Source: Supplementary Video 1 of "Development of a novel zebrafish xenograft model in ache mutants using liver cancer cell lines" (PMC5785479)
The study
The authors inject human liver cancer cells into the yolk sac of zebrafish embryos from crosses of ache sb55 heterozygotes, and compare homozygous mutants with their siblings. The ache gene encodes acetylcholinesterase, the enzyme that breaks down acetylcholine; sb55 is a loss-of-function point mutation.

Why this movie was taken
It documents the touch-evoked tail response test ("tail-test") used to sort larvae by phenotype at about 3 days post-fertilization. The larvae here are the sibling group, wild-type or heterozygous (written ache +/?); a companion movie shows homozygous mutants. It is a single transmitted-light view of a group of larvae in a dish, with no fluorescent marker used. No clock or scale bar is visible in the frames seen, and the frame interval and scale are not stated. The text does not say whether these larvae had been injected with cancer cells; the exact age in this clip is inferred from the test protocol.

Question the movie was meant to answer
How, if at all, do sibling (ache +/?) larvae respond when their tails are touched?

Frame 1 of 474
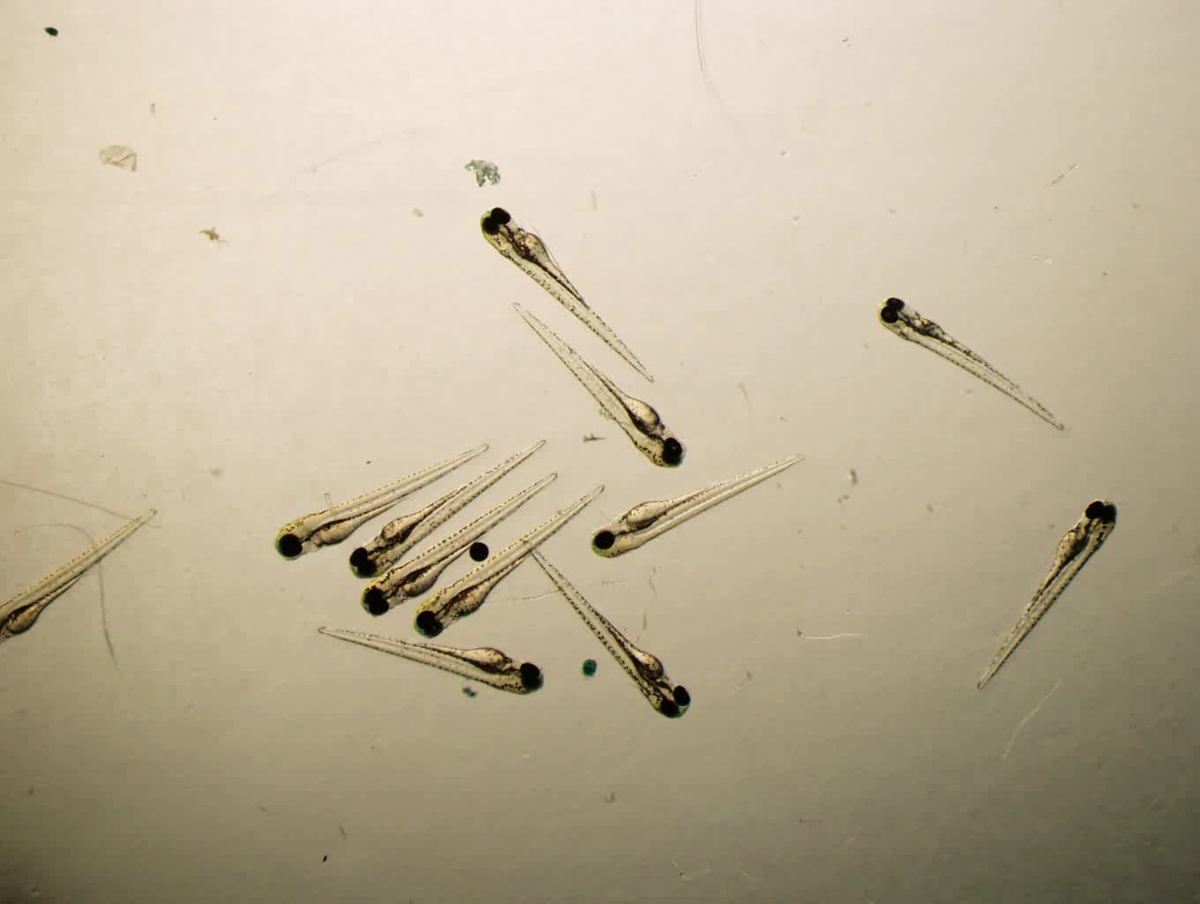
These are zebrafish larvae carrying at least one working copy of ache, at rest before any visible touch. A touch to the tail normally excites sensory neurons in the skin, mainly Rohon-Beard cells at this age. They drive spinal interneurons and hindbrain reticulospinal neurons such as the Mauthner cells. Motor neurons then release acetylcholine onto nicotinic receptors of trunk muscle, one side contracts into a bend, and alternating contractions propel the larva away. Acetylcholinesterase in the synaptic cleft ends each pulse, so the muscle can relax and fire again within milliseconds. Without the enzyme acetylcholine lingers, and homozygous sb55 larvae have been recognised at 72 hours by their lack of motor activity (PMC4607786). The tail-test therefore probes the whole chain, from skin to muscle, with transmitter clearance as the step that separates the genotypes.

About a dozen larvae lie here with straight trunks and tails, none caught in a bend, as expected of relaxed muscle, although one still cannot exclude movement. Densely pigmented eyes, melanophore stripes and a remaining yolk with its tapering extension fit roughly 3 days. Many lie on their sides, probably because the swim bladder is not yet inflated, so posture alone says little about motor function. No probe is visible, so responsiveness is still untested.

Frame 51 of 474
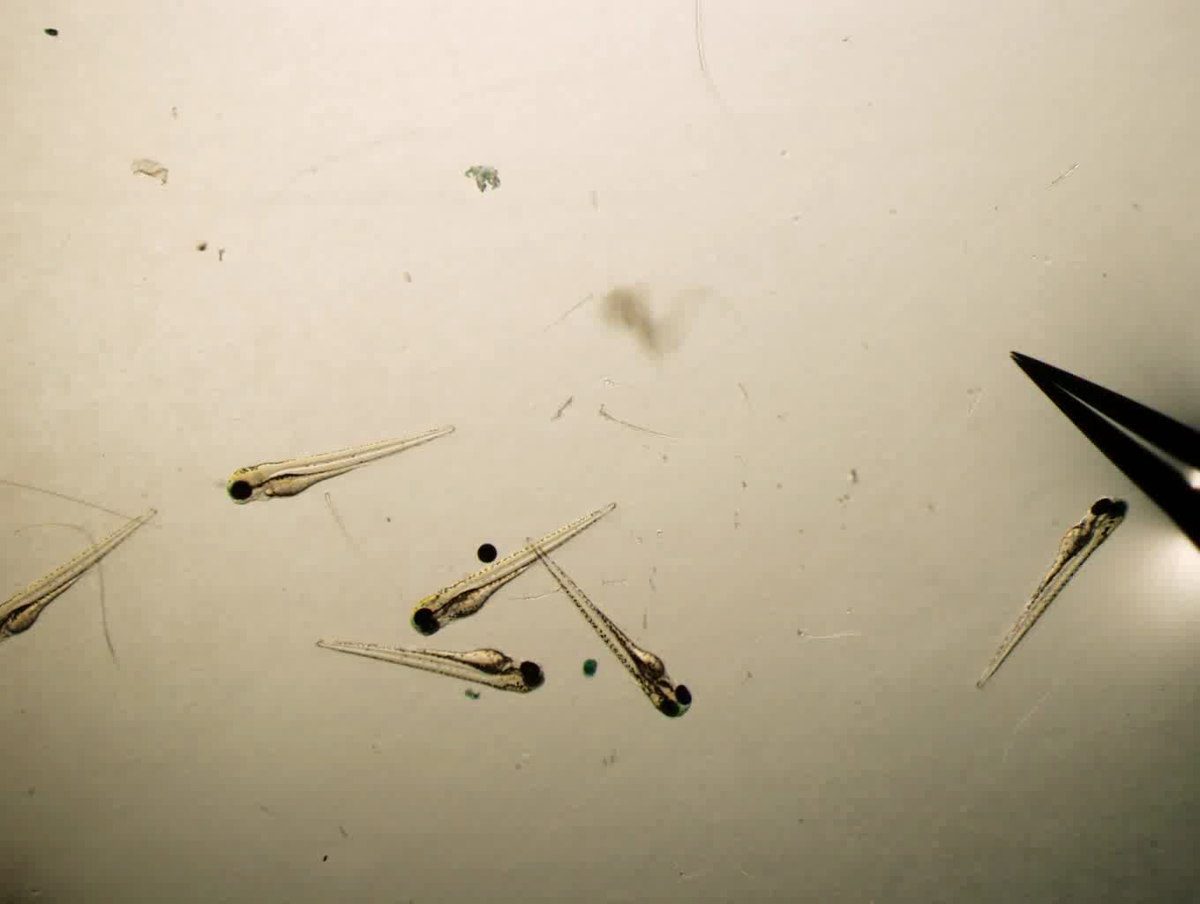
Touch now drives the larvae's escape circuit into full swimming. They stay still as the forceps come in above them. When the tip reaches the tail of a central larva, that animal alone first becomes a strongly bent blur; one frame later at least four neighbours are blurred or gone as well. Contact itself is not resolved. S-shaped blurs fit bends passing rapidly along trunk muscle, as left and right motor pools fire in turn.

Bumping by the first escapee, or water displacement sensed by hair cells of the ear or lateral line, probably recruited the neighbours. A larva resting apart keeps straight through all this and leaves only once the tip reaches its own tail. A swimmer that comes back into view passes close to the remaining central larvae without setting them off. In all, half of the original twelve have left their places. One larva still swims as a blur, while another has shifted and lies straight again, so its muscle can contract and then relax, as expected if acetylcholinesterase clears each pulse of acetylcholine. Others hold position, including one the forceps passed over; without a confirmed touch, they are not shown to be unresponsive.

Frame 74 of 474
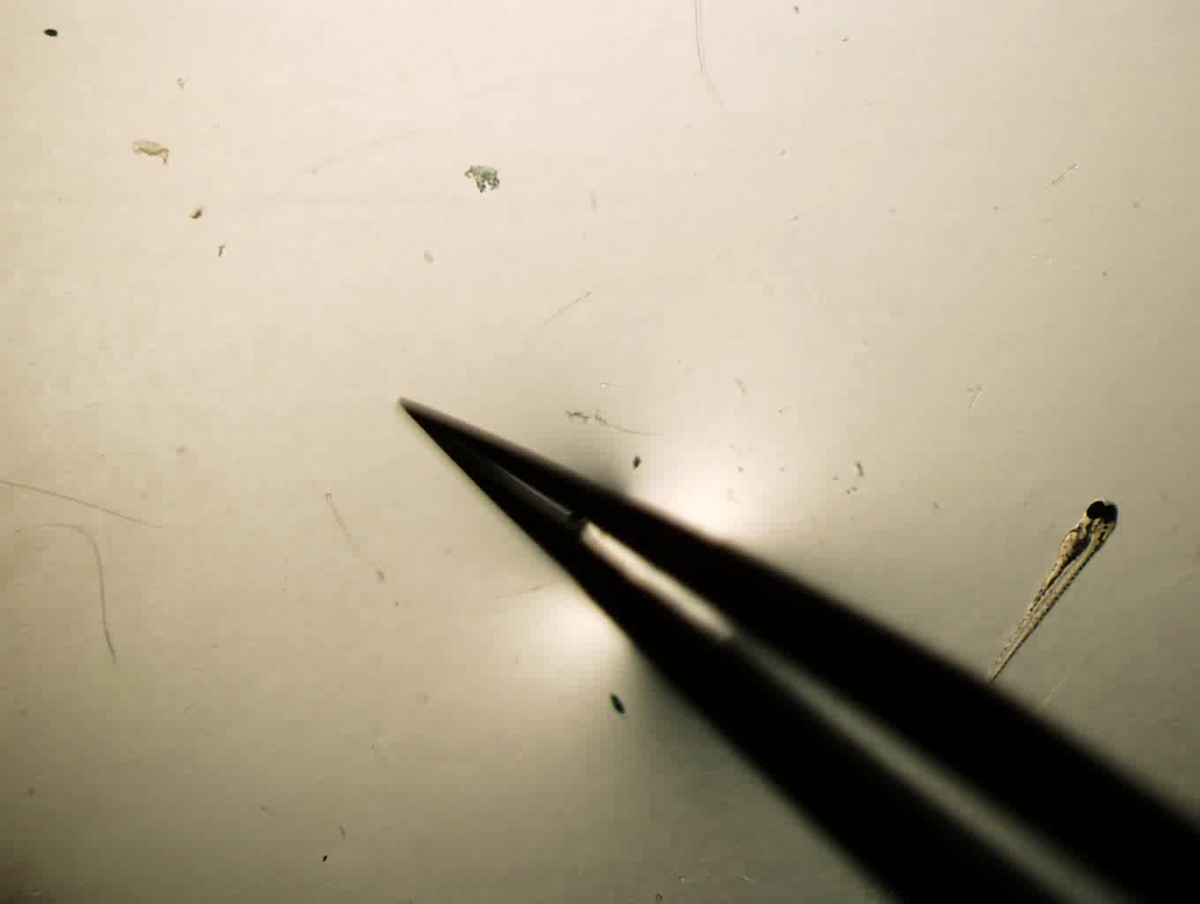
The larvae now escape one after another as the forceps reach each of them, so the escape circuit looks locally triggered and dependable across individuals. The larva approached over its trunk and head leaves first, then the one approached at its tail, which blurs as it swims off headfirst. The next stays put for several frames after the tip comes to its head, and goes only when the tip has passed along to its tail. The tip may have hovered above the head, where trigeminal neurons would sense touch, so Rohon-Beard neurons of the tail are the likelier input. The last leaves as the tip reaches its tail. Each had held still while close neighbours fled, which weakens water movement as a sufficient trigger and favours contact, though contact is still not resolved. The larva at the edge of the view leaves its place just after a neighbour bolts into it, perhaps bumped.

Each is gone within a few frames of its own trial, which fits fast, repeated bends with acetylcholine cleared between pulses. Larvae that earlier held position were thus responsive. The one remaining larva barely shifts and has not visibly been touched by the tip.

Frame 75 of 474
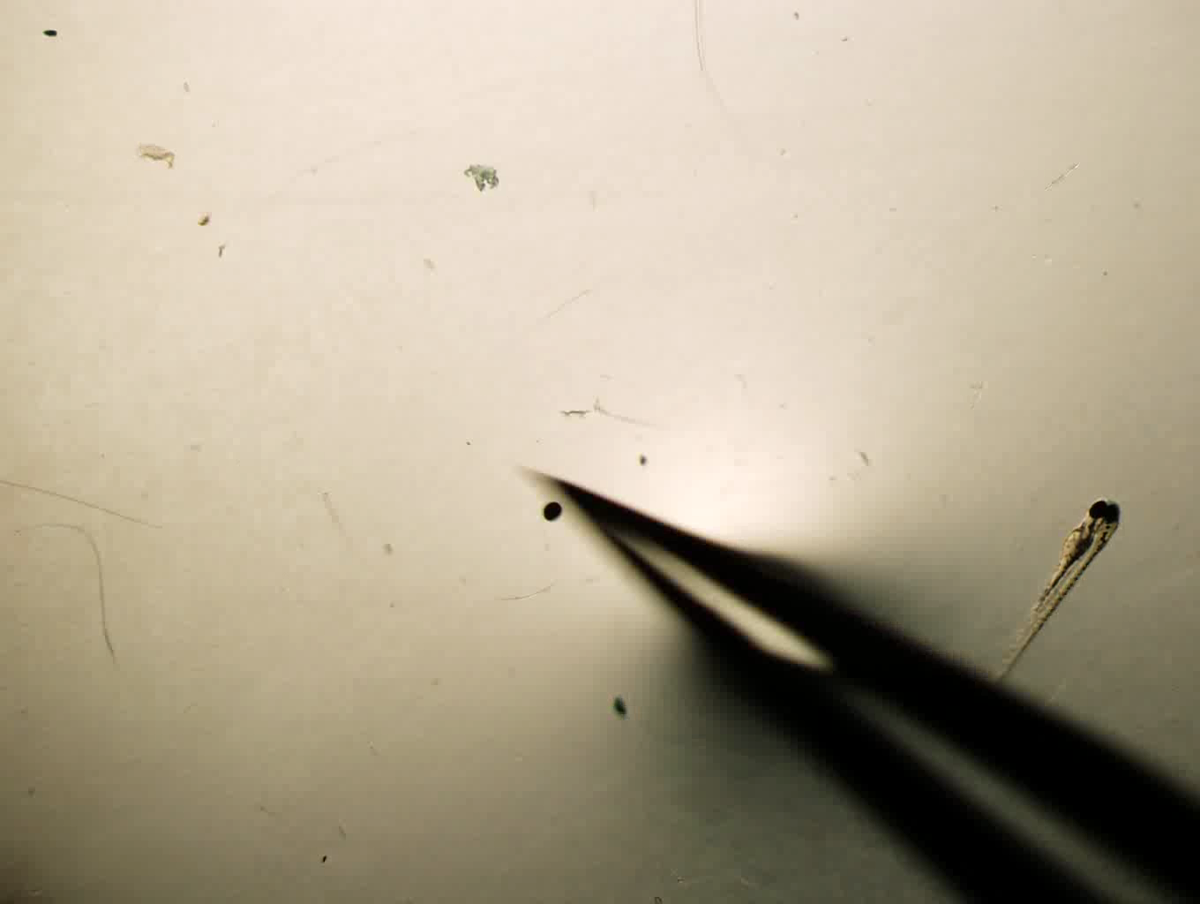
The last larva in view stays at rest, its escape circuit apparently not triggered, while the forceps begin to draw back. Its trunk and tail remain straight, without the bend or blur that marked its siblings' escapes. Its very slight shift resembles that of loose particles in the water, so it is probably carried passively rather than by its own muscle.

The forceps' shaft overlaps the tip of its tail in this view, but the shaft is out of focus there and probably lies above the larva, so this need not be contact. The nearby tool and the moving water have therefore not visibly been enough to set off swimming in this animal, in keeping with a need for direct touch. A larva that has not been clearly touched cannot yet be scored, and its stillness says nothing about acetylcholine clearance at its muscle.

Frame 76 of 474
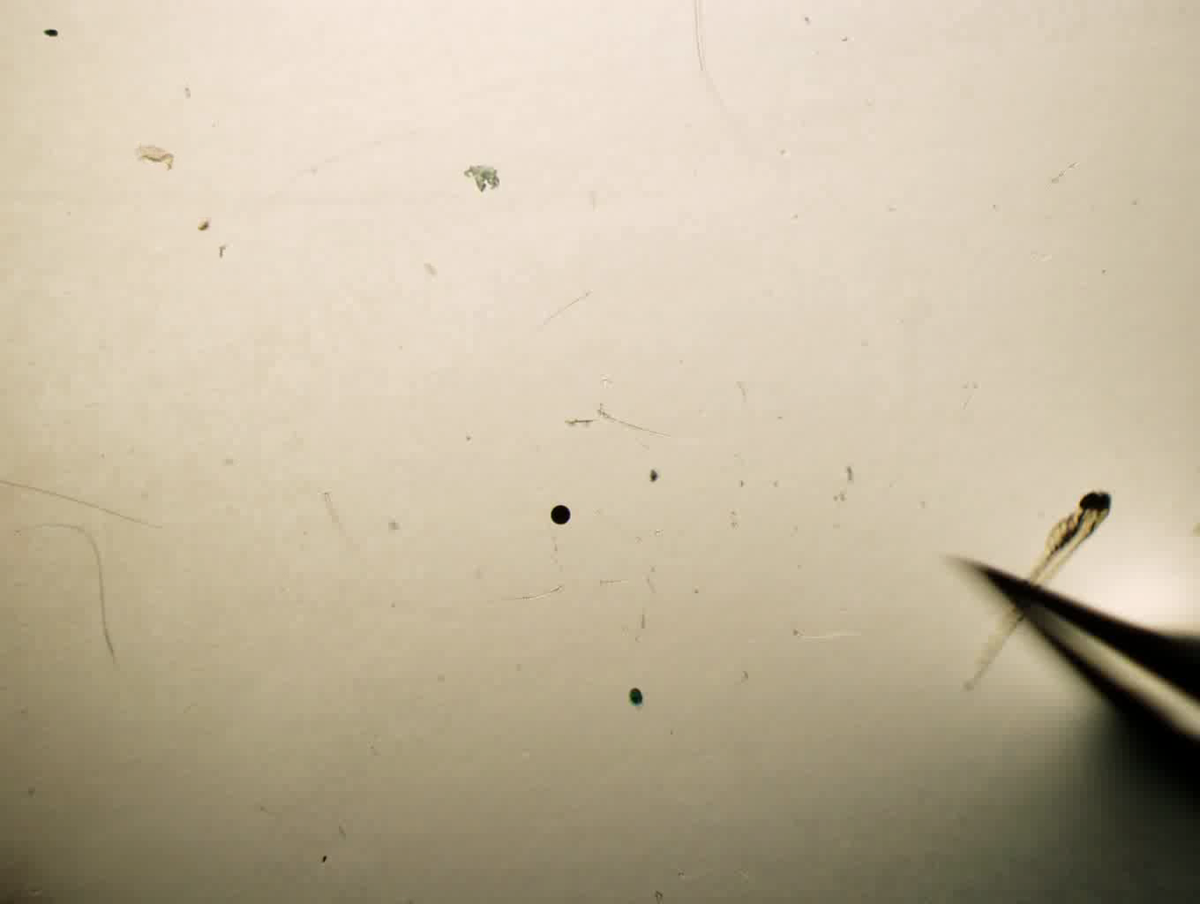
The last sibling larva is now being tested, and its escape circuit has produced no visible bend so far. The forceps cross its body behind the yolk, over the trunk and tail, where Rohon-Beard endings in the skin would sense touch, yet the body axis stays nearly straight. Contact is still not resolved, because the tool may lie just above the animal.

The larva has shifted slightly headward and sideways and seems to have rolled a little, with its two eyes overlapping more and its yolk showing more in profile. Water pushed by the forceps or a gentle nudge could do this without any muscle contraction, since loose particles nearby have also moved. Its tail looks fainter and softer, which could mean that it is tilted out of focus or just beginning to move. A single frame cannot separate a larva not yet touched from one whose response has not yet started, so it still cannot be scored.

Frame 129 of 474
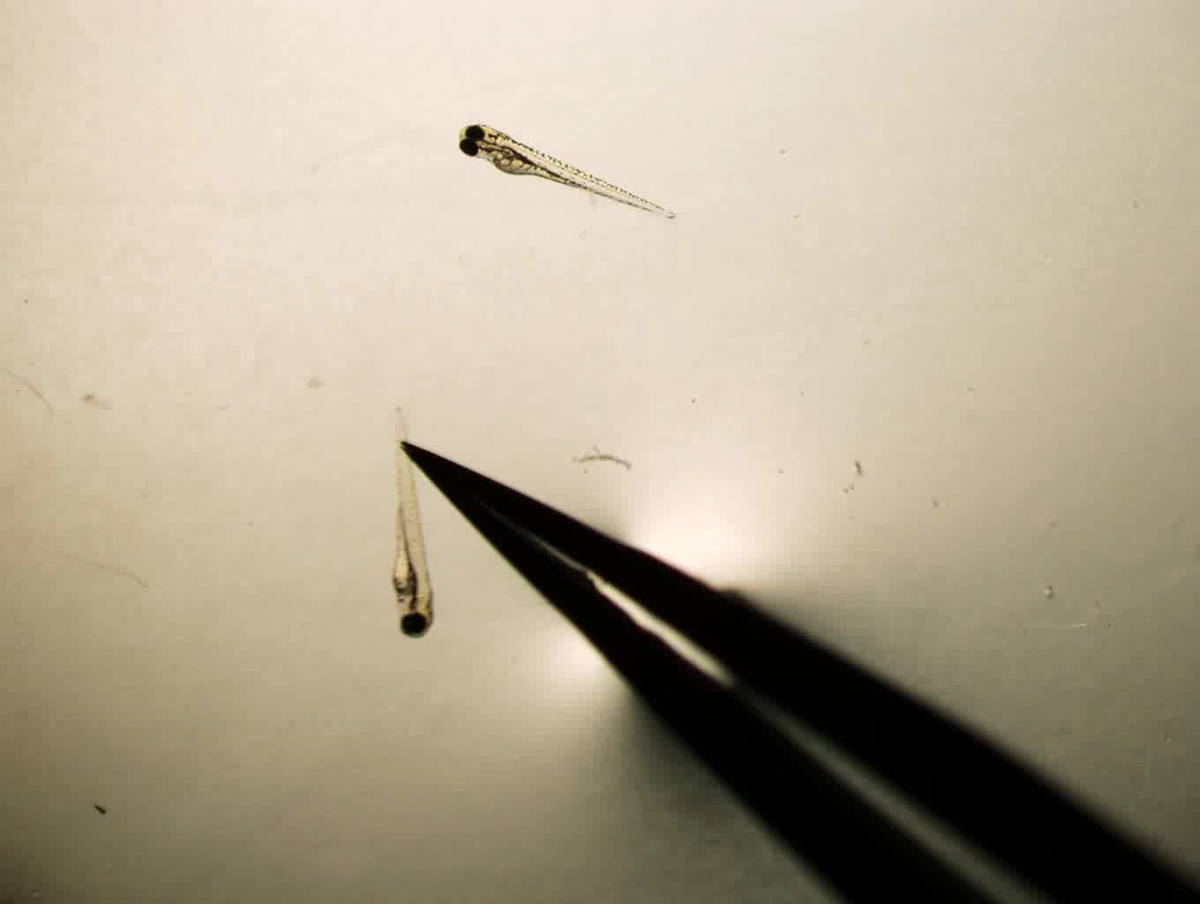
The last larva of the first group has now responded: as the tip comes onto its trunk it swims off headfirst, its tail blurred, while settled debris keeps its place. Its earlier stillness was therefore not a lack of response.

The dish is then shifted to bring more siblings into view. Two larvae with crossed bodies move passively with it and keep straight axes until the forceps reach their tails. One whips into a strongly bent blur, swims headfirst roughly three body lengths and comes to rest straight. Its trunk muscle has thus contracted hard and relaxed again, as acetylcholine clearance allows. Its partner, which lay across it, stays straight in nearly the same place, so neither brushing bodies nor stirred water was enough. It too is gone after the tip comes close to its tail, although the picture stalls here and its escape is not seen.

A larva a few body lengths away kept its posture throughout, again arguing against water movement as a sufficient trigger. The tip now overlies its tail without a visible bend, so this trial is still open. The first escapee of the crossed pair rests nearby and is carried with the dish, its axis straight.

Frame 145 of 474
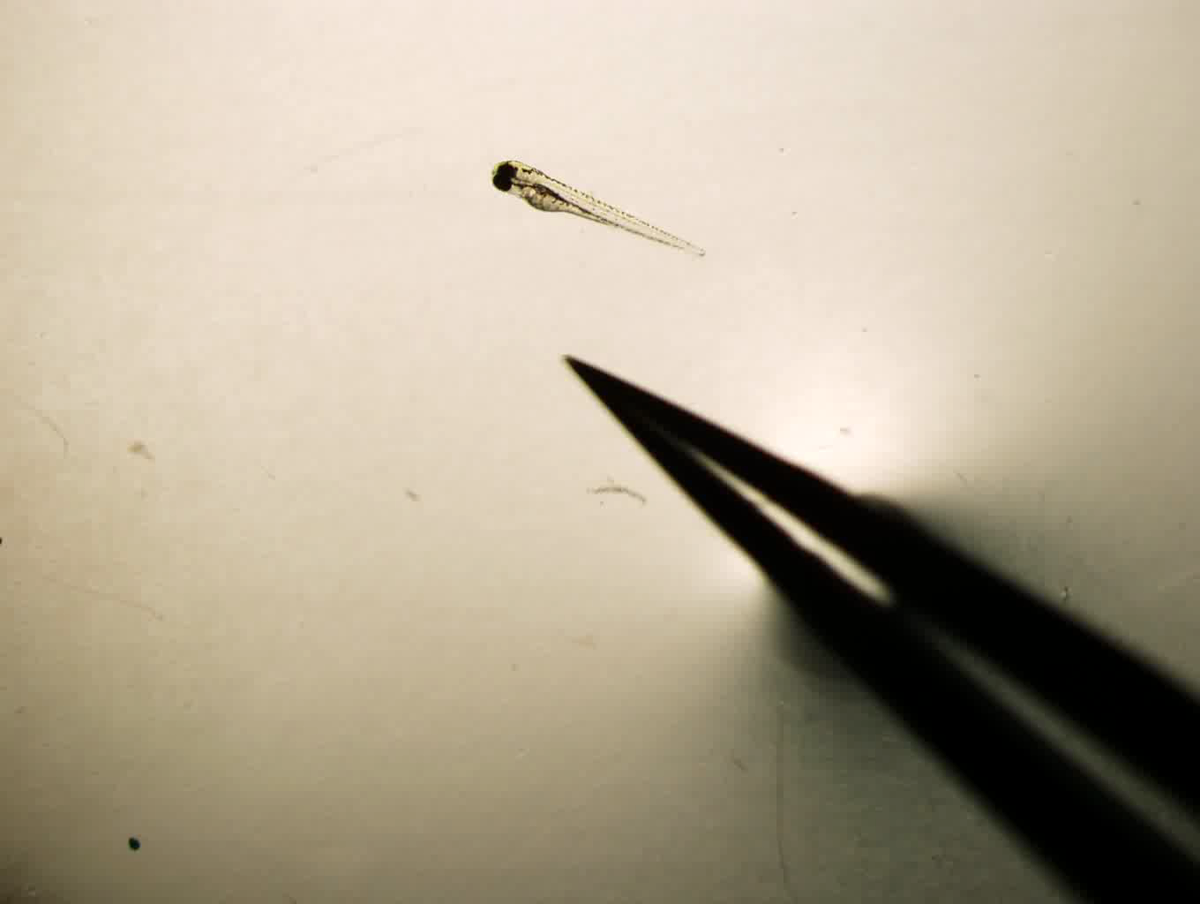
The larva whose trial was open has now responded by swimming off headfirst. It lies straight with the tip over its tail, then appears as a wavy, motion-blurred body more than a body length ahead of its resting place while debris stays put, and it soon leaves the view. The repeated curves fit left and right trunk muscle contracting in turn, which requires each pulse of acetylcholine to be cleared before the next. The recording holds one picture between these two postures, so the larva may have moved at any time in that gap, and neither a quiet period nor a reaction time can be read from it.

The remaining larva, which escaped from the crossed pair earlier, keeps a straight axis while its sibling flees. Its eyes come to overlap, so it has rolled slightly, probably in stirred water, as loose particles drift too. It then shifts roughly with loose debris as the view moves, without bending. The forceps are now close but have not reached it, so it has not yet been retested.

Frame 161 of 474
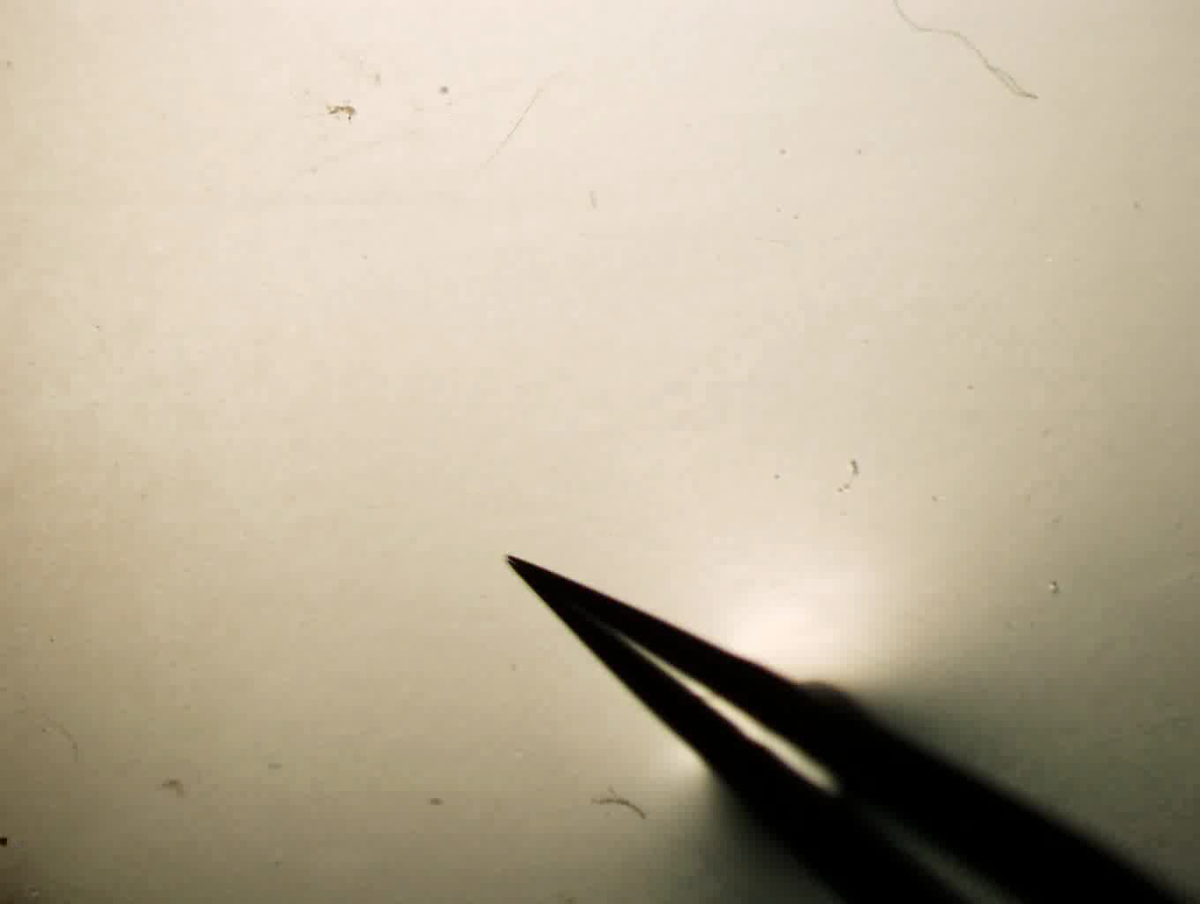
The last larva in this view has now escaped, and for this animal it is a second response: it is the one from the crossed pair that swam off first and then settled here. Its path from skin to muscle has therefore worked, rested and worked again. It lies straight as the moving dish brings it toward the forceps and only rolls, its two eyes separating and then overlapping again, which fits passive tilting in stirred water. It then appears with its tail next to the tip, its body axis turned and trunk curved, its head thrust away from the tool and its tail blurred. It has moved farther headward than shifting debris explains, so its own trunk muscle is probably driving it. It has left the view in the next distinct picture.

The tail position makes touch-sensitive Rohon-Beard neurons the likely input, although contact is unresolved. In other work touch from behind favours forward swimming with little turning (PMC4904276), broadly as here. One caught bend cannot show left-right alternation, but the quick departure suggests that contractions repeated, as acetylcholine clearance allows. No larva remains in view to test.

